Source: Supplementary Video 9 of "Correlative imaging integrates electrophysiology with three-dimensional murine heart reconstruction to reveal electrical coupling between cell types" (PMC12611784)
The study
The authors optically map electrical activity in isolated, perfused mouse hearts, then fix, clear and image the same hearts in 3D with a light-sheet microscope, and align the two datasets to ask how fibrosis relates to electrical conduction. They compare desmoglein-2 mutant mice (Dsg2 mut/mut, a model of arrhythmogenic cardiomyopathy) with littermate controls.

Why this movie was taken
It is one of two example recordings, from different Dsg2-mutant hearts, in an extra-beat test. The heart beats in its own sinus rhythm while an electrode stimulates the right ventricular outflow tract; here a stimulus comes soon after a sinus beat. Contraction is blocked with blebbistatin. A voltage-sensitive dye (di-4-ANBDQPQ) reports membrane potential: green is resting, red is depolarized. The fixed grey line outlines the heart; fixed white lines outline compact fibrosis from the 3D reconstruction. Single panel, recorded at 1 ms per frame; the file appears to repeat each recorded frame several times. No clock or scale bar is visible in the frames supplied.

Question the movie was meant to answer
How does electrical activation travel across the heart after sinus and stimulated beats, and how does its path relate to the outlined fibrosis?

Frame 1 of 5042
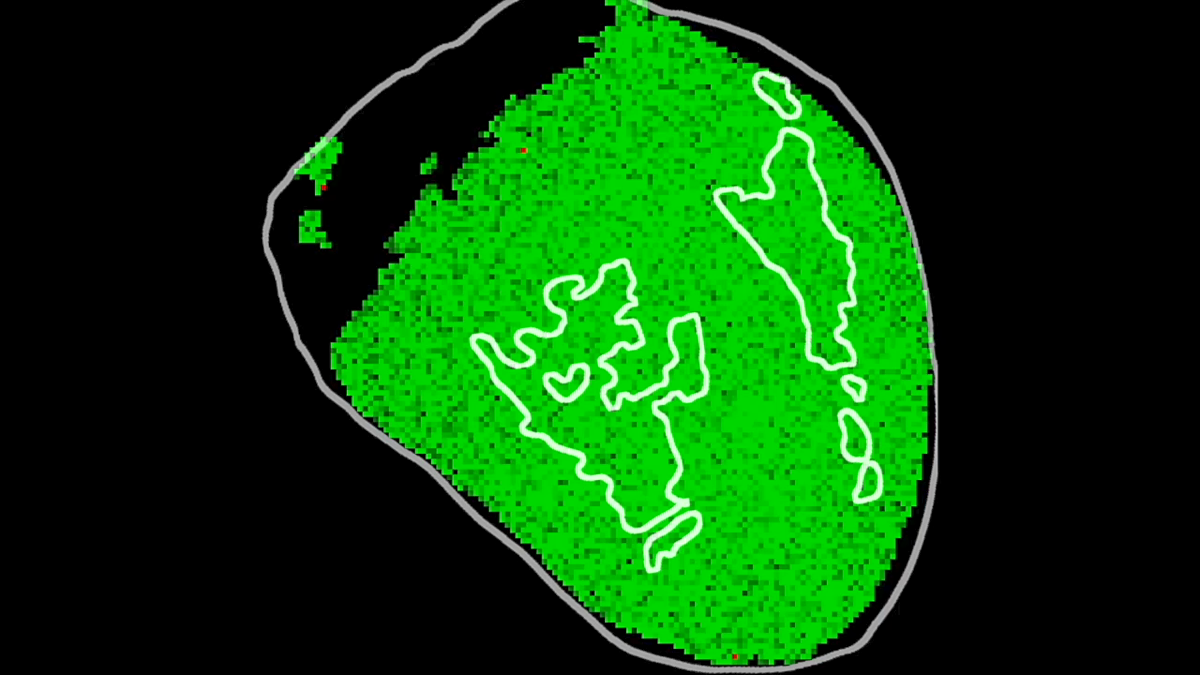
The ventricles are in electrical diastole: myocytes across nearly the whole mapped surface sit at resting potential, held there mainly by inward-rectifier K⁺ current. The dye reports rest almost uniformly, and the few lone depolarized pixels are more likely noise than local firing, since a coupled sheet would not confine excitation to single points.

Normally a sinus impulse crosses the AV node, runs down the His-Purkinje network and breaks through to the epicardium at several sites within milliseconds. Na⁺ current then drives each myocyte's upstroke, and gap junctions at the intercalated discs pass current to the next cell. Desmoglein-2 anchors desmosomes in those same discs; its mutation is known to cause myocyte loss, replacement scar and often disturbed coupling.

Here compact fibrosis forms a large, ragged patch in mid-ventricle and a long strip with small satellites near one lateral margin. Tissue inside the outlines also reads as resting, but that cannot show whether it is excitable; surviving myocytes may share the area with scar. Part of the base gives no usable signal.

The outflow-tract stimulus soon after a sinus beat will ask whether incompletely recovered tissue, activated from an abnormal site without the normal Purkinje entry, conducts slowly or detours around scar.

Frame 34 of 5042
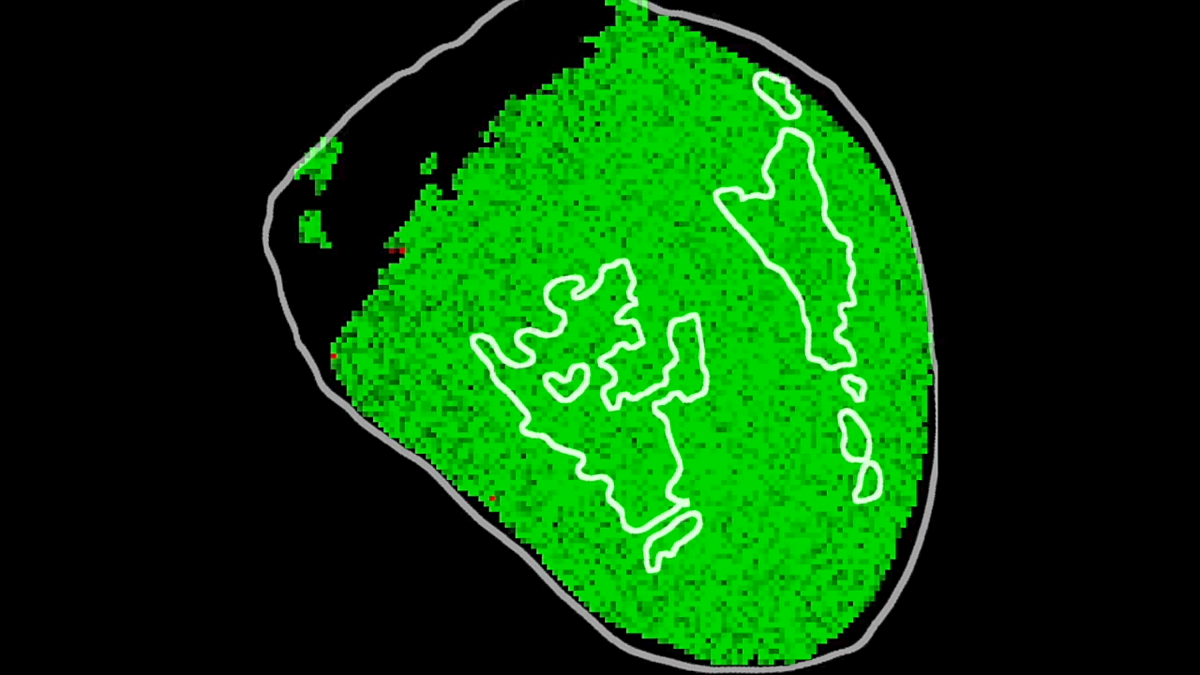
The ventricles stay in diastole, with no wavefront forming anywhere on the mapped surface. Because the file repeats recorded frames, this stretch probably covers only a few milliseconds, a small part of a mouse cardiac cycle. Working ventricular myocytes have little pacemaker current, so they are expected to hold a flat resting potential until an impulse reaches them. The dye is consistent with that, showing no sustained drift toward depolarization inside or outside the fibrosis outlines.

The few depolarized pixels appear and vanish at changing places, mostly along the edge of usable signal. A tiny cluster at the basal edge recurs but does not recruit its neighbours, which supports the earlier reading of noise rather than local firing. Any sinus impulse already under way in the atria, AV node or Purkinje network would be invisible here, so this quiet surface cannot show how soon the next beat will arrive.

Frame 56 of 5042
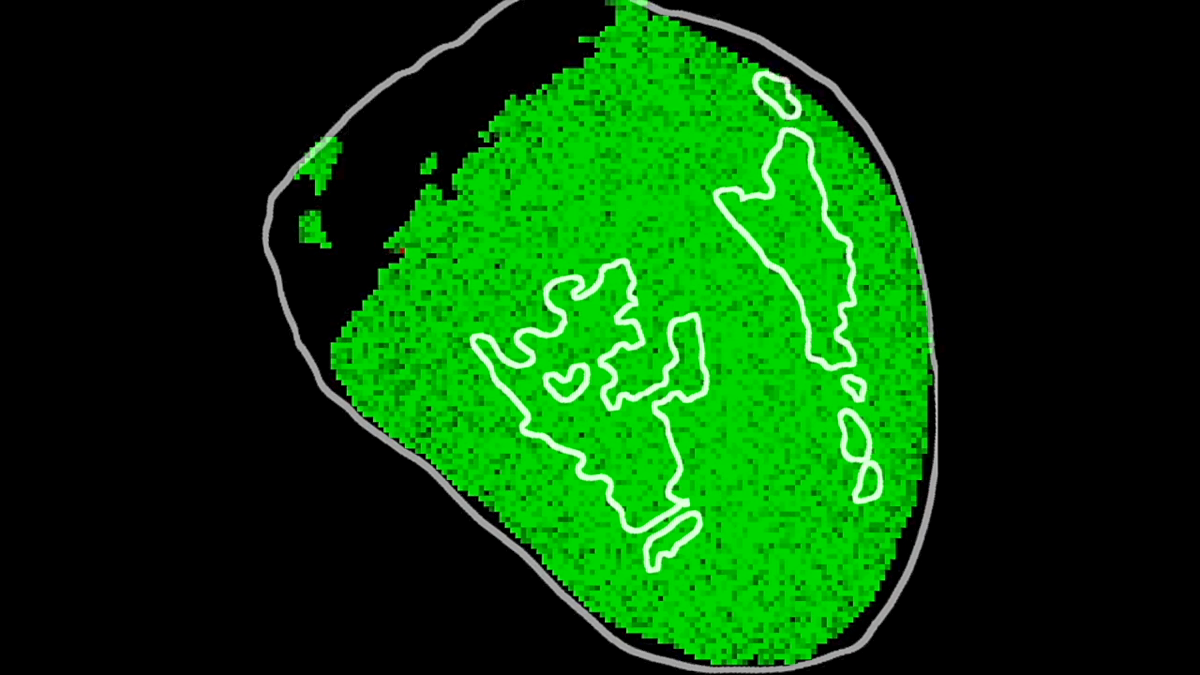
The ventricular myocytes remain in diastole, and neither a sinus breakthrough nor a stimulated wavefront has reached the mapped surface. The small depolarized cluster at the basal edge fades to almost nothing while its neighbours stay at rest, and a single depolarized pixel near the lateral margin comes and goes. Real excitation there would be expected to spread through gap junctions within a millisecond or two, so this weakens any case for a local focus.

The continued quiet matters for the test to come. Mouse ventricular myocytes repolarize quickly, and at a steady negative resting potential their Na⁺ channels recover from inactivation. The next impulse, if it is the sinus beat, will therefore probably meet largely recovered tissue, giving a baseline for the early stimulated beat. The dye shows no difference in rest between the fibrosis outlines and their surroundings, so any conduction defect stays hidden until a wave arrives.

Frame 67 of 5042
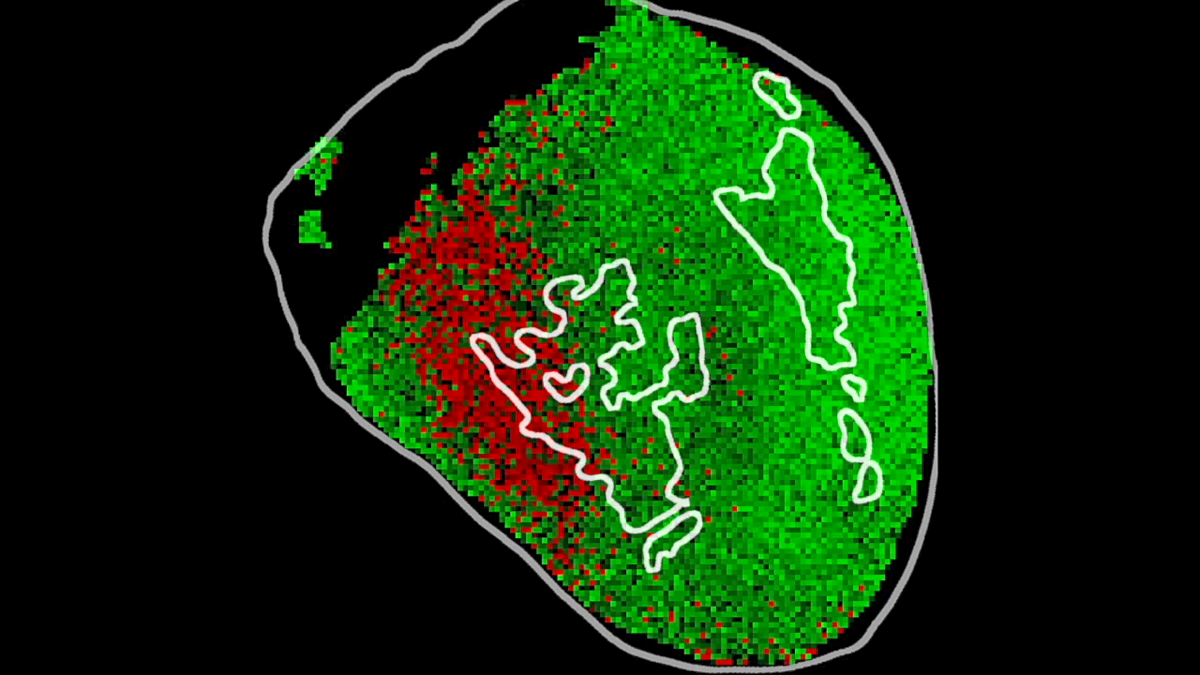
The ventricles have now begun a beat. Between these frames a broad band of myocardium on one flank, from near the base toward the apex, depolarizes almost at once, probably within one or two recorded milliseconds, and then holds with no visible advance because the recorded frame repeats. In those myocytes Na⁺ channels have opened and driven the upstroke.

So wide an onset fits a Purkinje-fed sinus breakthrough better than a stimulus, which should start at one spot near the outflow tract and spread outward. Scattered depolarization at the apical margin may be a second breakthrough. Much of the mid-ventricle is partly depolarized, while the opposite flank is closest to rest and probably activates later.

Excitation already covers the near edge of the central fibrosis, so that border does not block this beat; surviving myocytes probably carry it, though light from adjacent or deeper muscle could contribute. The rest of the patch is still below full depolarization, with slightly more advanced tissue just beyond it, hinting at local delay.

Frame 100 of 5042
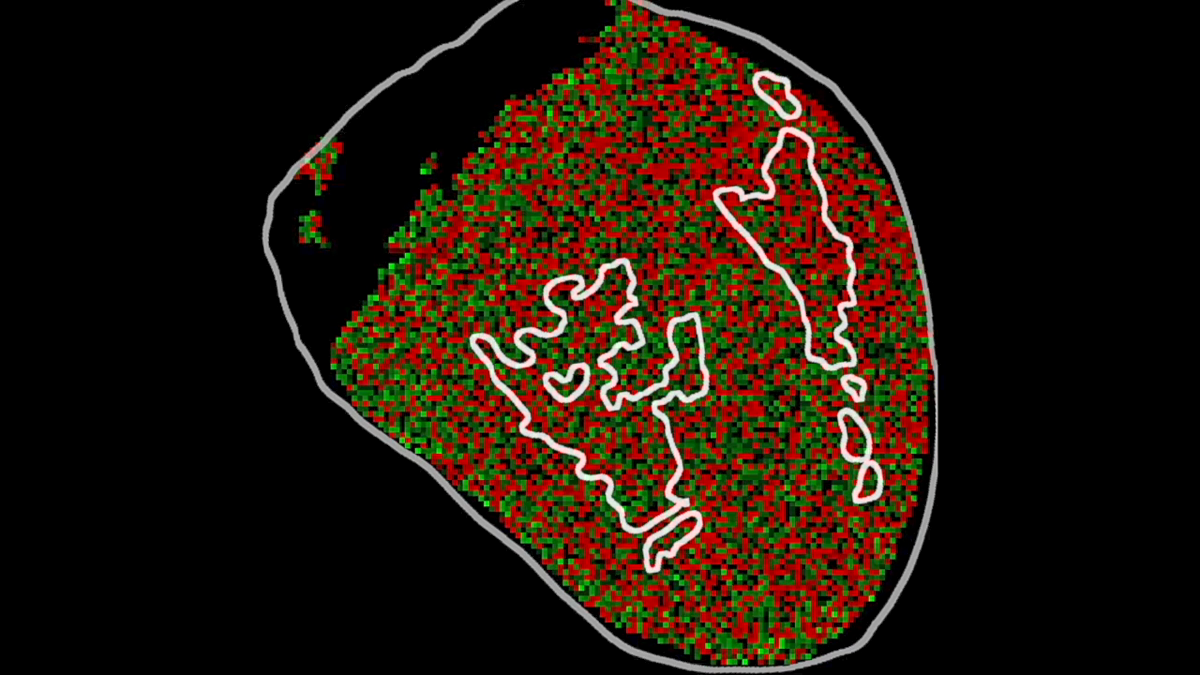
The sinus beat has swept the ventricles and repolarization has begun. From the first flank, depolarization spread over nearly all the mapped surface within probably a few milliseconds, as expected when Purkinje delivery helps cell-to-cell conduction. The last myocytes at rest lay behind the long lateral fibrosis: excitation reached the muscle beyond both its ends first, while its outer part and the tissue between it and the margin waited, then fired. The scar probably slowed entry here, though this region is also far from the first breakthrough. The central patch depolarized with its surroundings, so the delay I suggested there did not persist.

Resting signal now returns, starting on the early flank and spreading to mid-ventricle, while the late lateral side stays more depolarized. Repolarization thus roughly follows activation, presumably as K⁺ currents outweigh declining Ca²⁺ current. The speckle is probably noise around intermediate voltage, not neighbouring cells repolarizing independently. A very early stimulus would meet unevenly recovered muscle.

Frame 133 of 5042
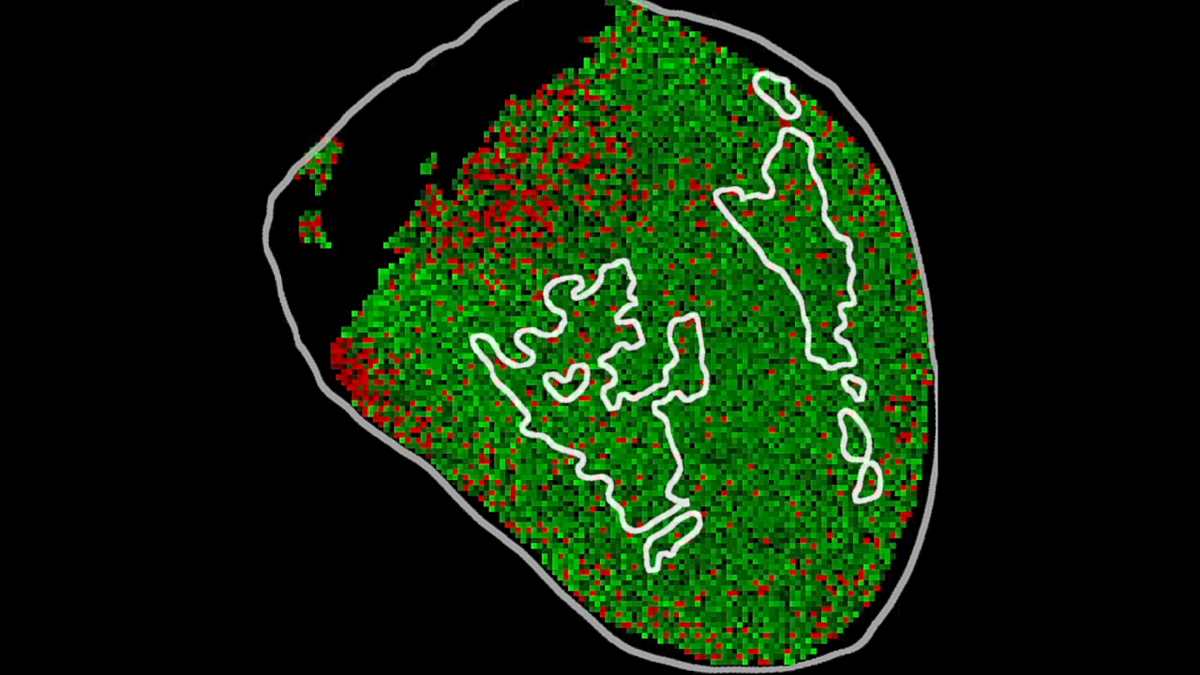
The ventricles have finished repolarizing, and a new activation is starting at the base. Resting signal filled in gradually as K⁺ currents, with little remaining Ca²⁺ current to oppose them, returned the myocytes toward resting potential. The muscle between the two scars cleared first, while the base, apical margin and both flanks kept more scattered depolarization. This weakens my earlier statement that repolarization follows activation, because the early flank did not stay ahead. Tissue inside both fibrosis outlines recovered along with its surroundings.

Then myocytes depolarize in two places: a speckled patch along the basal edge and a compact cluster at the basal end of the early flank, with resting muscle between them. This is probably the early outflow-tract stimulus, since a new sinus beat is unlikely so soon. The two patches could be one wave emerging from unmapped base, or separate breakthroughs. Their patchy signal suggests early or partial depolarization. Neither has reached the fibrosis, so its effect on this beat is still untested.

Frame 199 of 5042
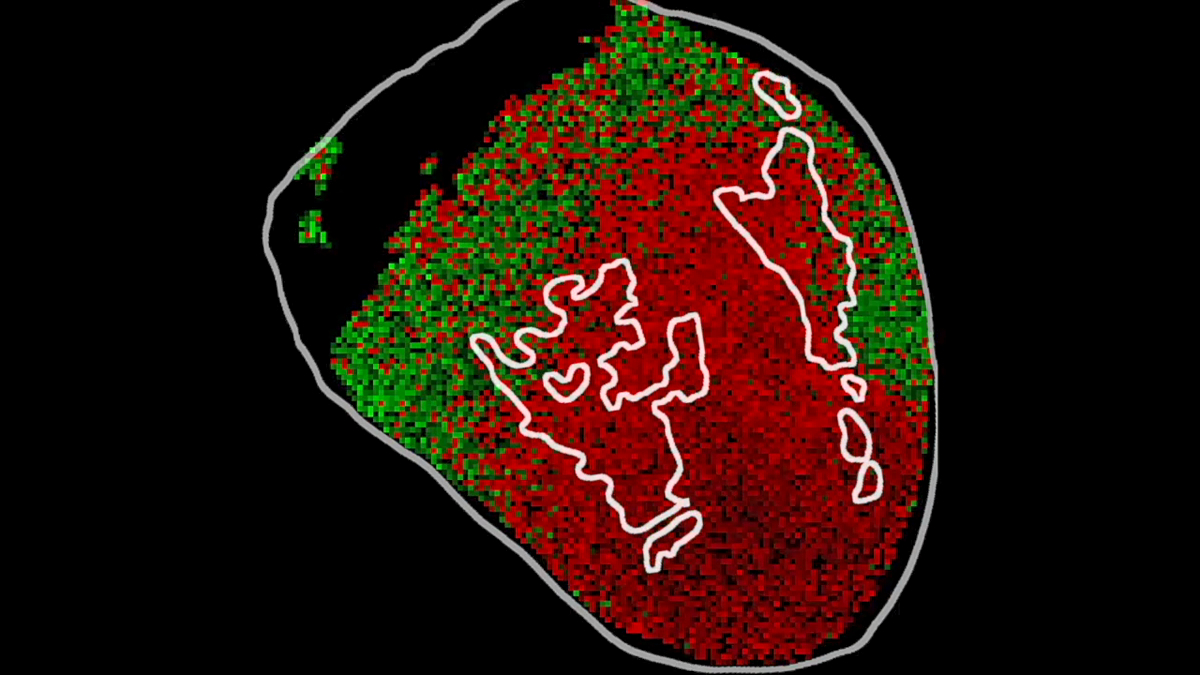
The stimulated beat fails in one direction and gets through in another. The two basal patches join and excitation runs along the base to its far tip, but it does not enter mid-ventricle from there; the basal signal fades while the adjoining muscle stays near rest. No compact fibrosis is outlined at that border, so residual Na⁺ channel inactivation, weak coupling or unmapped diffuse fibrosis could cause the block. Meanwhile the front creeps down the early flank toward the apex, slow before it meets scar, then enters the flank-side edge of the central fibrosis while also running alongside.

From there the centre depolarizes quickly, along with the apical-lateral muscle, which fires while less depolarized tissue still separates it from the main front. Purkinje fibres or deeper muscle probably help; a fused sinus impulse is possible.

Meanwhile the base and upper flank repolarize, so tissue behind the block becomes excitable again. One-sided block beside slow conduction is the known setting for re-entry. The margin behind the long lateral fibrosis again lags, although muscle past its apical end has fired, which strengthens the case for delayed entry there; distance may contribute.

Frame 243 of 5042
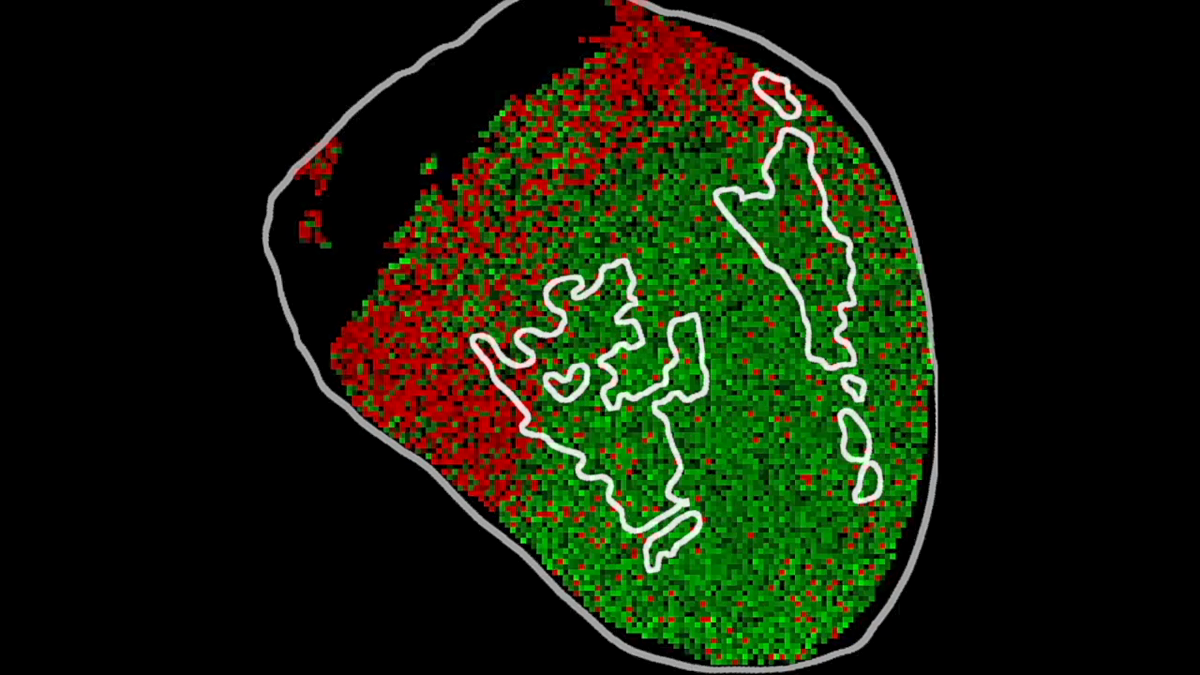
The stimulated beat has turned back on itself: excitation returns to the base and early flank through mid-ventricle and closes a circuit on the mapped surface. The margin behind the long lateral fibrosis fires, so entry there was delayed rather than blocked. At the same time the front in mid-ventricle advances into the recovered basal muscle, in the direction opposite to the one that failed, and from there reaches the inner flank beside the central fibrosis while the outer margin is still at rest. It then fills the flank, the basal corner and the isolated basal islands.

This continuous path makes re-entry the best explanation. One-way block at the base protected that muscle, and the slow trip down the flank gave it time to recover Na⁺ channels. A coincident stimulus or focus is less likely, because the re-excitation joins the advancing front instead of starting apart from it.

Behind the front, the central patch, mid-ventricle and lateral side repolarize. The new front now largely stops along the flank-side edge of the central fibrosis. Scar could be hindering it, but the muscle beyond has only just repolarized, so residual refractoriness could do the same.

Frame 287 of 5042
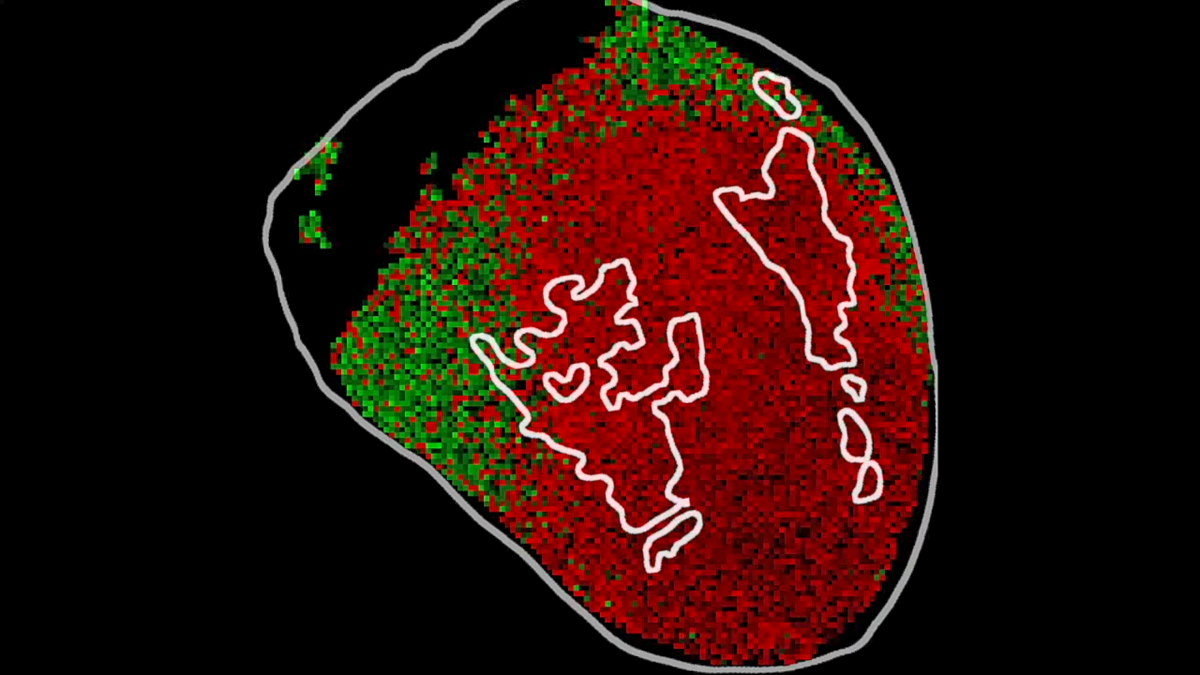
The re-entrant wave makes the next stage of its circuit, again with slow spread followed by rapid capture. The front creeps down the flank toward the apex and enters the near edge of the central fibrosis. It then crosses the patch and adjacent basal muscle, with the patch's far lobe lagging. The stop I noted at the scar edge was therefore delay, not lasting block; time for Na⁺ channels to recover may have helped it pass.

The apex and most remaining muscle then fire quickly, while a less depolarized pocket persists between the scars. This again suggests Purkinje or deep-muscle entry. The margin behind the long lateral fibrosis fires last, its apical part before its basal part.

Meanwhile the early flank and base repolarize, so the muscle where the loop last closed is becoming excitable beside freshly excited mid-ventricle. The flank-to-centre sequence repeats that of the stimulated beat, as one circuit travelled again would. The loop passes round the flank-side part of the central fibrosis but also through its outline, so the slow, briefly blocked edge may help hold the circuit open without the scar being an inert core.

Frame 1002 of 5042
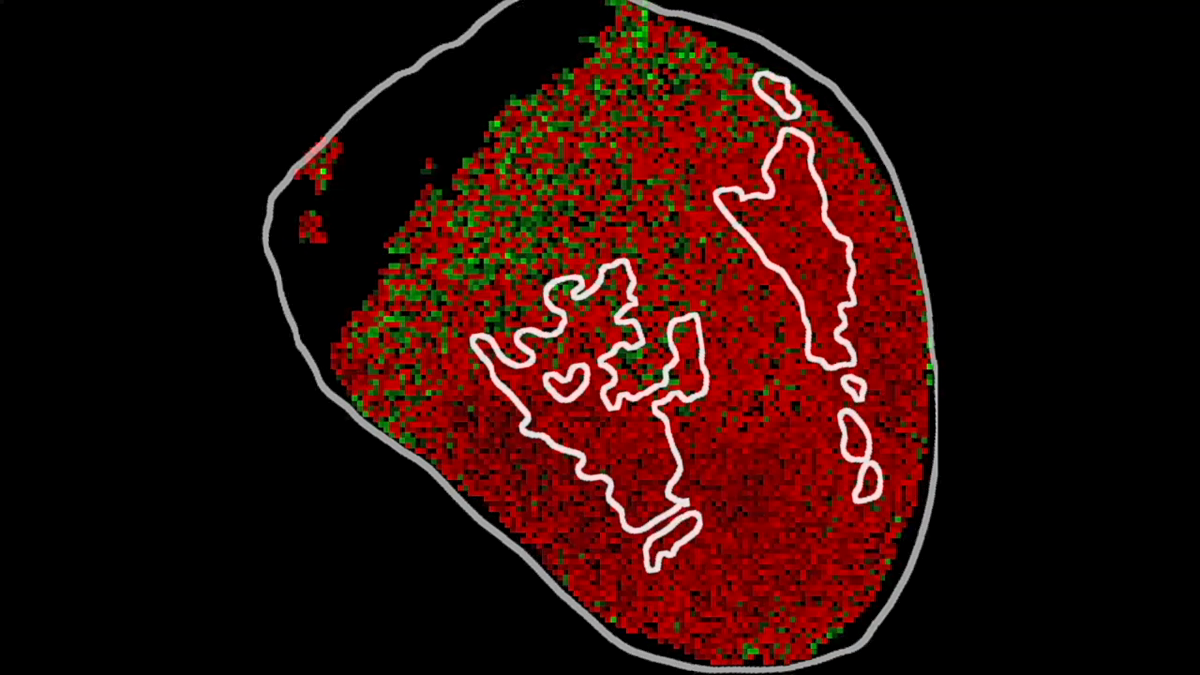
The extra beats have become a sustained ventricular tachyarrhythmia, and the re-entrant wave has reversed direction. Early in this stretch it travels back along the base and re-excites the flank once more, but this time the flank front dies near the central scar. The basal muscle instead leads into mid-ventricle, apex and finally the flank. Block has thus switched limbs, probably because recovery differed between them.

The reversed order then repeats. Over the latest cycle, fresh depolarization passes from the early flank to the base, then to the basal-lateral and apical-lateral muscle and apex, which fire just before the flank depolarizes again. The ventricles never rest as a whole, since some muscle recovers while other muscle fires; each region probably regains Na⁺ channel availability just before the wave returns. Re-entry explains this best, though a repeating focus with delayed conduction remains possible.

The sequence runs around mid-ventricle, including the central fibrosis. Tissue within that outline still cycles, often with mixed, intermediate signal, so the scar may help anchor the circuit without being proven its core. At the lateral fibrosis, muscle near both ends fires before the margin midway along it, again suggesting delayed entry. The apical-lateral corner's early firing suggests that deeper muscle or Purkinje fibres contribute.

